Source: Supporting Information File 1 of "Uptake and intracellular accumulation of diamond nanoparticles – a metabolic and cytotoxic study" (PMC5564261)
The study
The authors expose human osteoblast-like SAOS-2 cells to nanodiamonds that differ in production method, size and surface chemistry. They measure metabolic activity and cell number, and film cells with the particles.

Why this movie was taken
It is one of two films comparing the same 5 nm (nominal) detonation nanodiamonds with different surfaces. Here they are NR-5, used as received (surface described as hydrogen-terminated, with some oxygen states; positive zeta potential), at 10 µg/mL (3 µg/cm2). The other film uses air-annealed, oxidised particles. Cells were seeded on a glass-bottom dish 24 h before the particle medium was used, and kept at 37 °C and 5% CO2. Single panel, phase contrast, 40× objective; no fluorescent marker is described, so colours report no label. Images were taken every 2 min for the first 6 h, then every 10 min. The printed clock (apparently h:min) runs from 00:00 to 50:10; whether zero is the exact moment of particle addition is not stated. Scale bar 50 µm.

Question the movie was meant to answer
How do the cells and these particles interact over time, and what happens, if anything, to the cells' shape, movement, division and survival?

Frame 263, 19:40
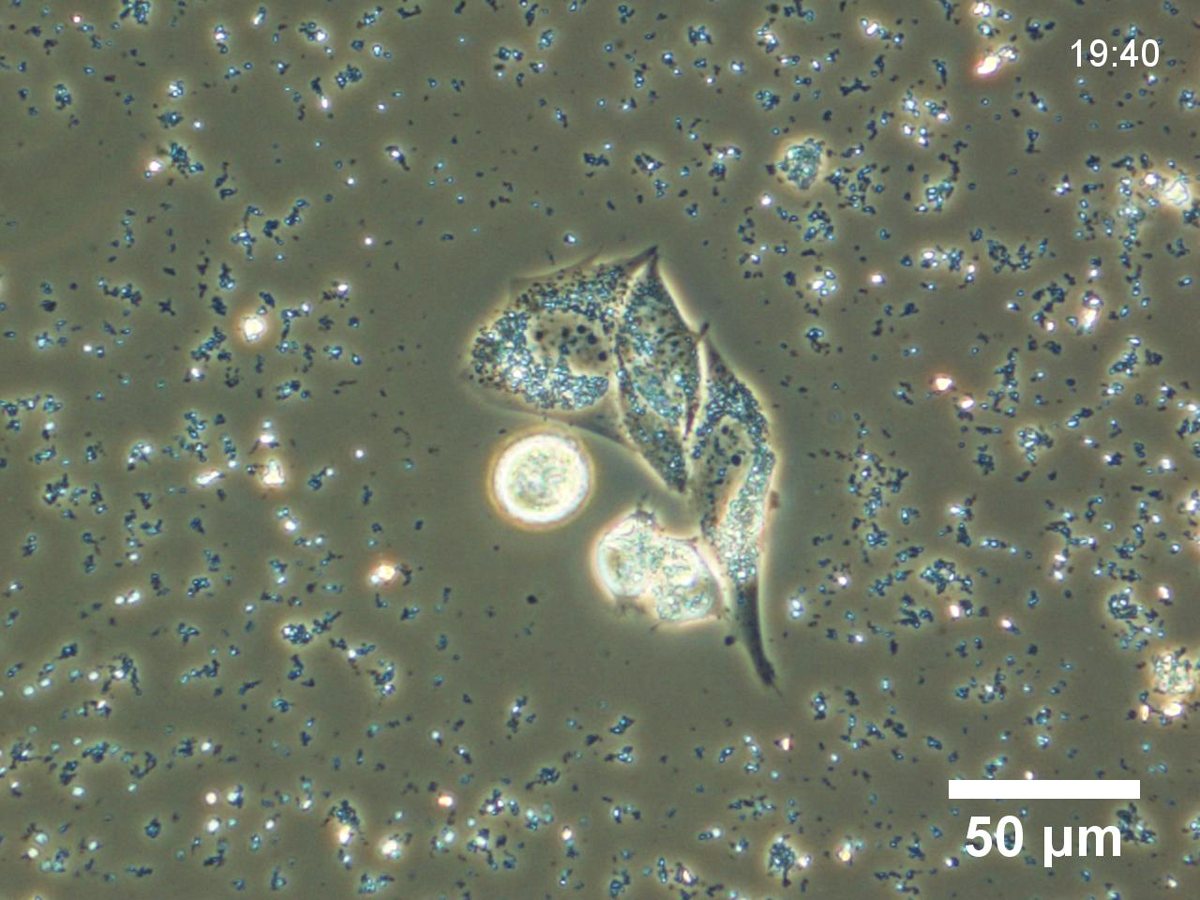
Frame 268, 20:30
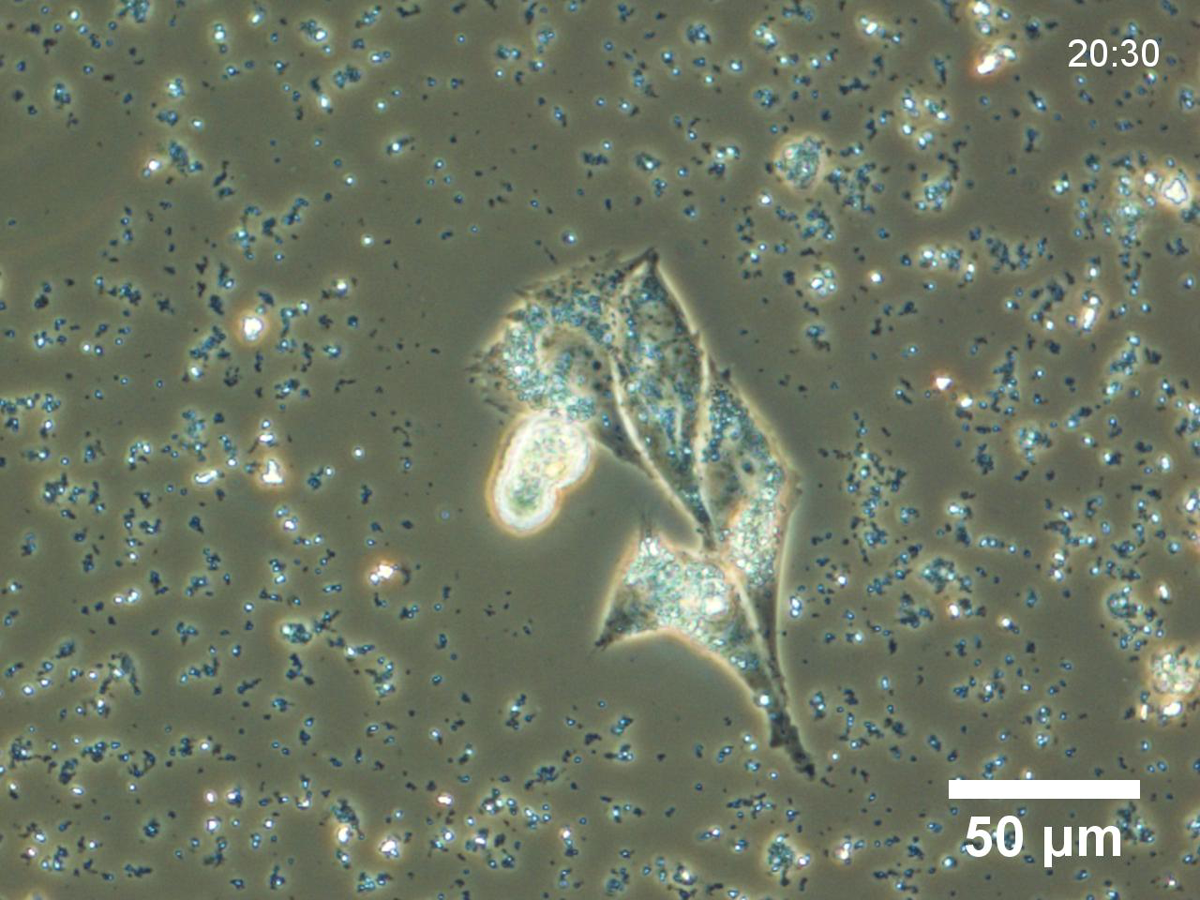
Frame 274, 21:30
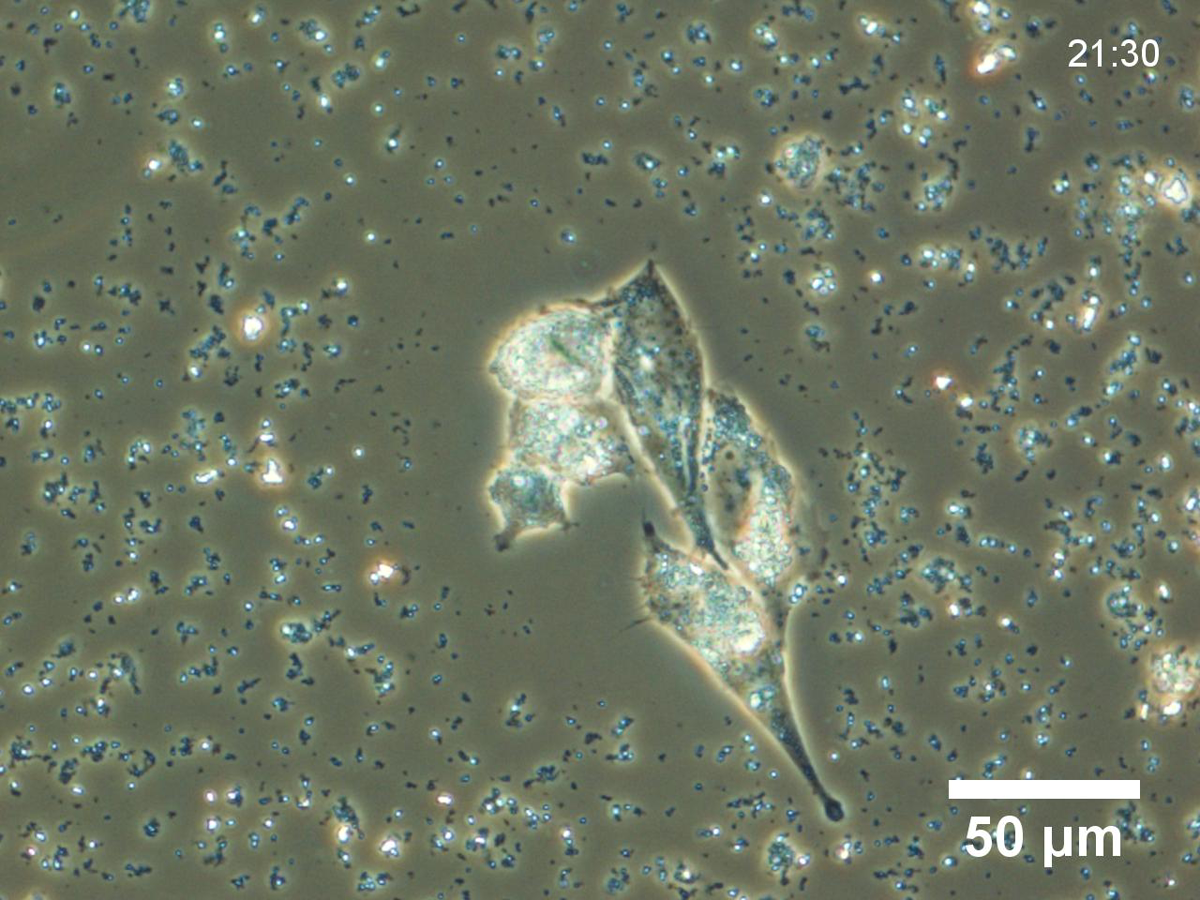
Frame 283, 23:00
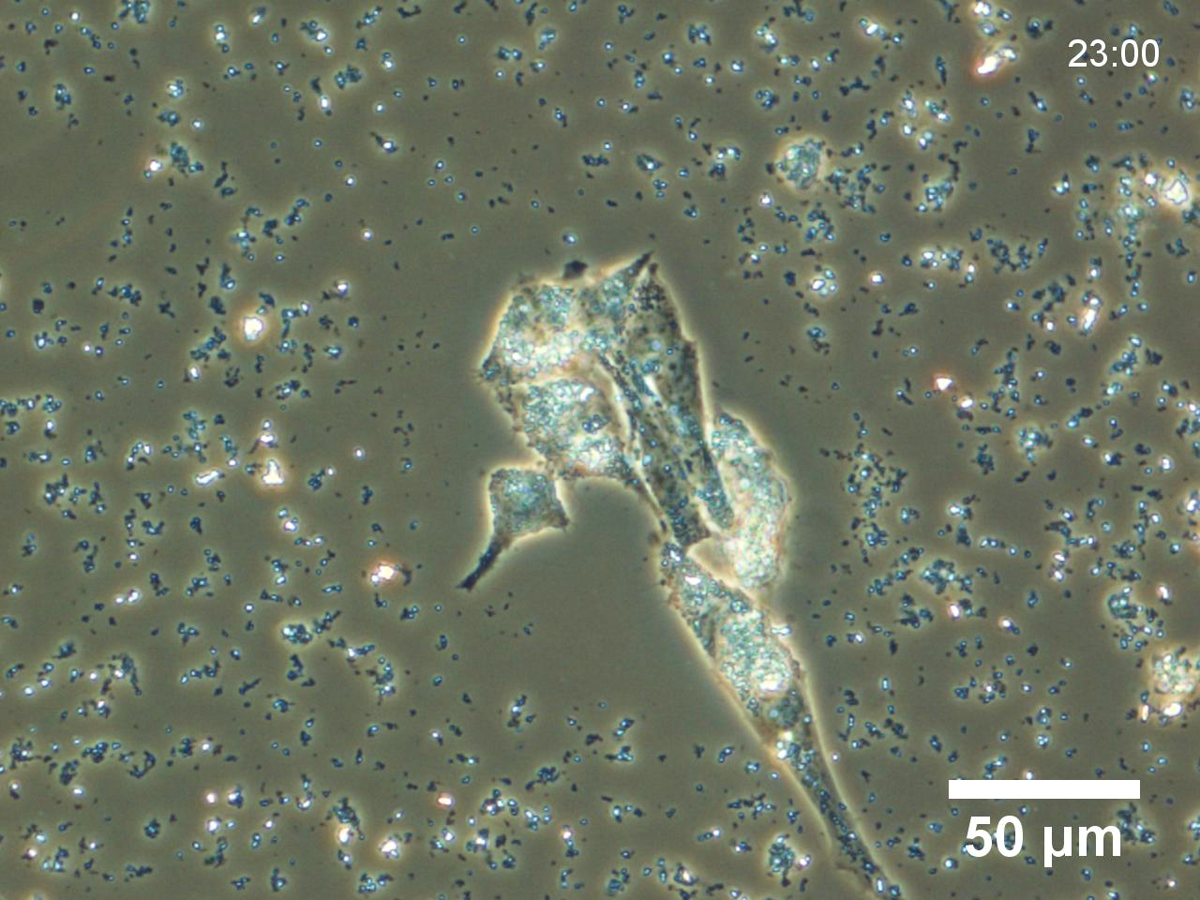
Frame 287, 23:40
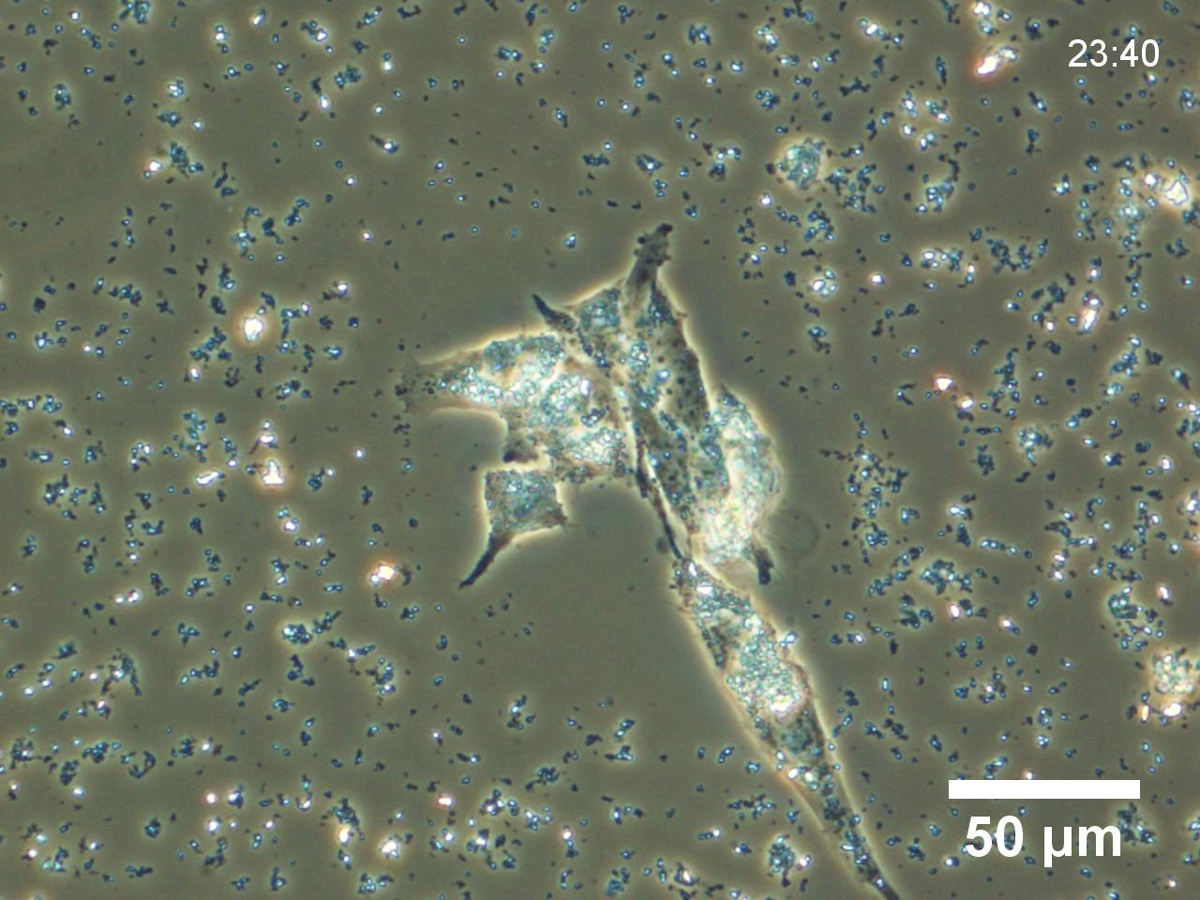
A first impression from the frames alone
Five divisions should give eleven cells, but far fewer separate bodies can be counted at the end. Seen: about six cells at the start and five furrowing events by 21:50, with no cell seen leaving or fragmenting. By 42:50-50:10 only about six or seven bodies or nuclei stand out, and the island covers no obviously larger area than at the start. The lower division has two clear lobes at 19:40, but by 21:30-22:30 I see no firm border inside the resulting tapered body. Known: furrows can regress to give binucleate cells, and osteosarcoma lines are often aneuploid. Inference: some daughters may have re-fused, stacked on neighbours, or been enclosed by another cell. Overlap of thick, granule-filled cells is the simplest explanation, but the notes never balance the cell count.

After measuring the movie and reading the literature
Missing daughter cells are mostly stacked or dying
Six diamond-loaded bone-cancer cells divided five times; soon afterwards nine to ten of the expected eleven can be pointed out, later ones overlap or round up and become hard to count, and one division may or may not have merged back.

What could not be done comes first. I could not trace all eleven expected cells: one daughter of a middle cell drops out of view soon after division, and the four middle daughters share one outline for about four hours. At the end only seven of eleven bodies are firm, as the first reader said; three more are arguable.

The starting count and the furrows are real. Six nuclei are plain at frame 1, and five of five furrows are seen between 17:00 and 21:50. The paper says the same, and adds that at least half the cells are dead at the end.

Just after the last division, at 22:50, nine of eleven bodies or nuclei are clear and a tenth is likely. So most daughters exist as separate units then, and what shrinks later is mainly our ability to see them. One small daughter of the left division is seen rounding, turning refractile and being drawn onto its neighbour. The island contracts from roughly 5200 to 3300 µm² by hand outline. Overlap, contraction and probable death are enough; broad re-fusion is not needed, though it is not strictly excluded for the untraced daughter.

The lower division is the one open case. Its cleft is visible at 263-267 and gone at 268, after which one outline holds two nucleolus-like zones and one granule cluster. That would fit a regressed furrow. But in the oxidised-particle film one daughter pair also loses its furrow within one frame. On rechecking I found that a neighbour later joins that pair, so my first reading of it was wrong. Followed further, the resulting three nuclei enter mitosis separately: one cell rounds and furrows while two nuclei remain, then a second rounds alone. Those daughters therefore most likely stayed separate despite an invisible border. In the main film two lobes also reappear at 382-416, with a neighbour's process in the cleft. I put regression at about 27%, for one division of five.

My line detector could not tell real borders from granular cytoplasm, and crystal tracking failed, so this rests on inspection by eye. No effect of particles on division was tested. Population counts at this dose are about 78% of control at 3 days and 118% at 7 days, read by eye. Failed cytokinesis after particle uptake is already published for polystyrene and carbon nanotubes. The shortfall is chiefly a projection artefact with one unresolved division; labelled histone and membrane would settle it.

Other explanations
(1) D3 furrow regression giving one binucleate cell: about 28%, for 1 of 5 divisions. FOR: cleft lost in one step; single outline; two nucleolus-like zones around one granule cluster. AGAINST: the NA-5 pair loses its furrow as fast yet later behaves as separate cells; two lobes at 382-416 and two tails after 420, though a neighbour's process lies in that cleft. It overlaps with the main explanation, as only one cell is at stake.
(2) D3 daughters stayed separate, tightly apposed or overlying: about 60%. About 12% cannot be assigned.
(3) Cell-in-cell enclosure: under 10%. D4a is pressed on D5a as it rounds; no enclosing vacuole or crescent nucleus seen, not testable without confocal.
(4) Re-fusion of several daughters: about 5%. D4 and D5 daughters are separate after division; D1/D2 show at least three zones but were not all traced.
(5) Splice or drift: rejected.
(6) Cells leaving or disintegrating: none seen leaving in sampled frames; blebs and ghost-like spheres are shed. Not every frame was inspected.

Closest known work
Nearest opened: PMC5127043: 30 nm polystyrene particles held in endosomes give 9.97% binucleated macrophages against 0.83% in controls, with a film of failed cytokinesis; raised also in tumour lines. Same: endocytosed particles and possible cytokinesis failure. Differs: particle, cell type, labelled and counted. PMC4910772 (opened): long carbon nanotubes in the contractile ring cause binucleation, short ones do not; differs by long rigid fibres. PMC5564261 is the source (opened). Abstract only: PMC5355243 (asbestos), PMC7153471 (nanodiamonds in dividing yeast). Left as new: at most one unproven SAOS-2 division with nanodiamonds.

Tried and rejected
Automatic area mask leaked into substrate particles. Bright-line cleft detector, two versions, did not separate borders from granular cytoplasm. Crystal tracking unreliable for one mark. Splice/drift rejected. My first reading of the NA-5 pair included a migrating neighbour and was withdrawn; replaced by checks. D1/D2 full trace attempted and not achieved. A check labels shifted, raw panels used. Tests needed but impossible here: nuclear and membrane labels, confocal sections, a matched 40x particle-free film.

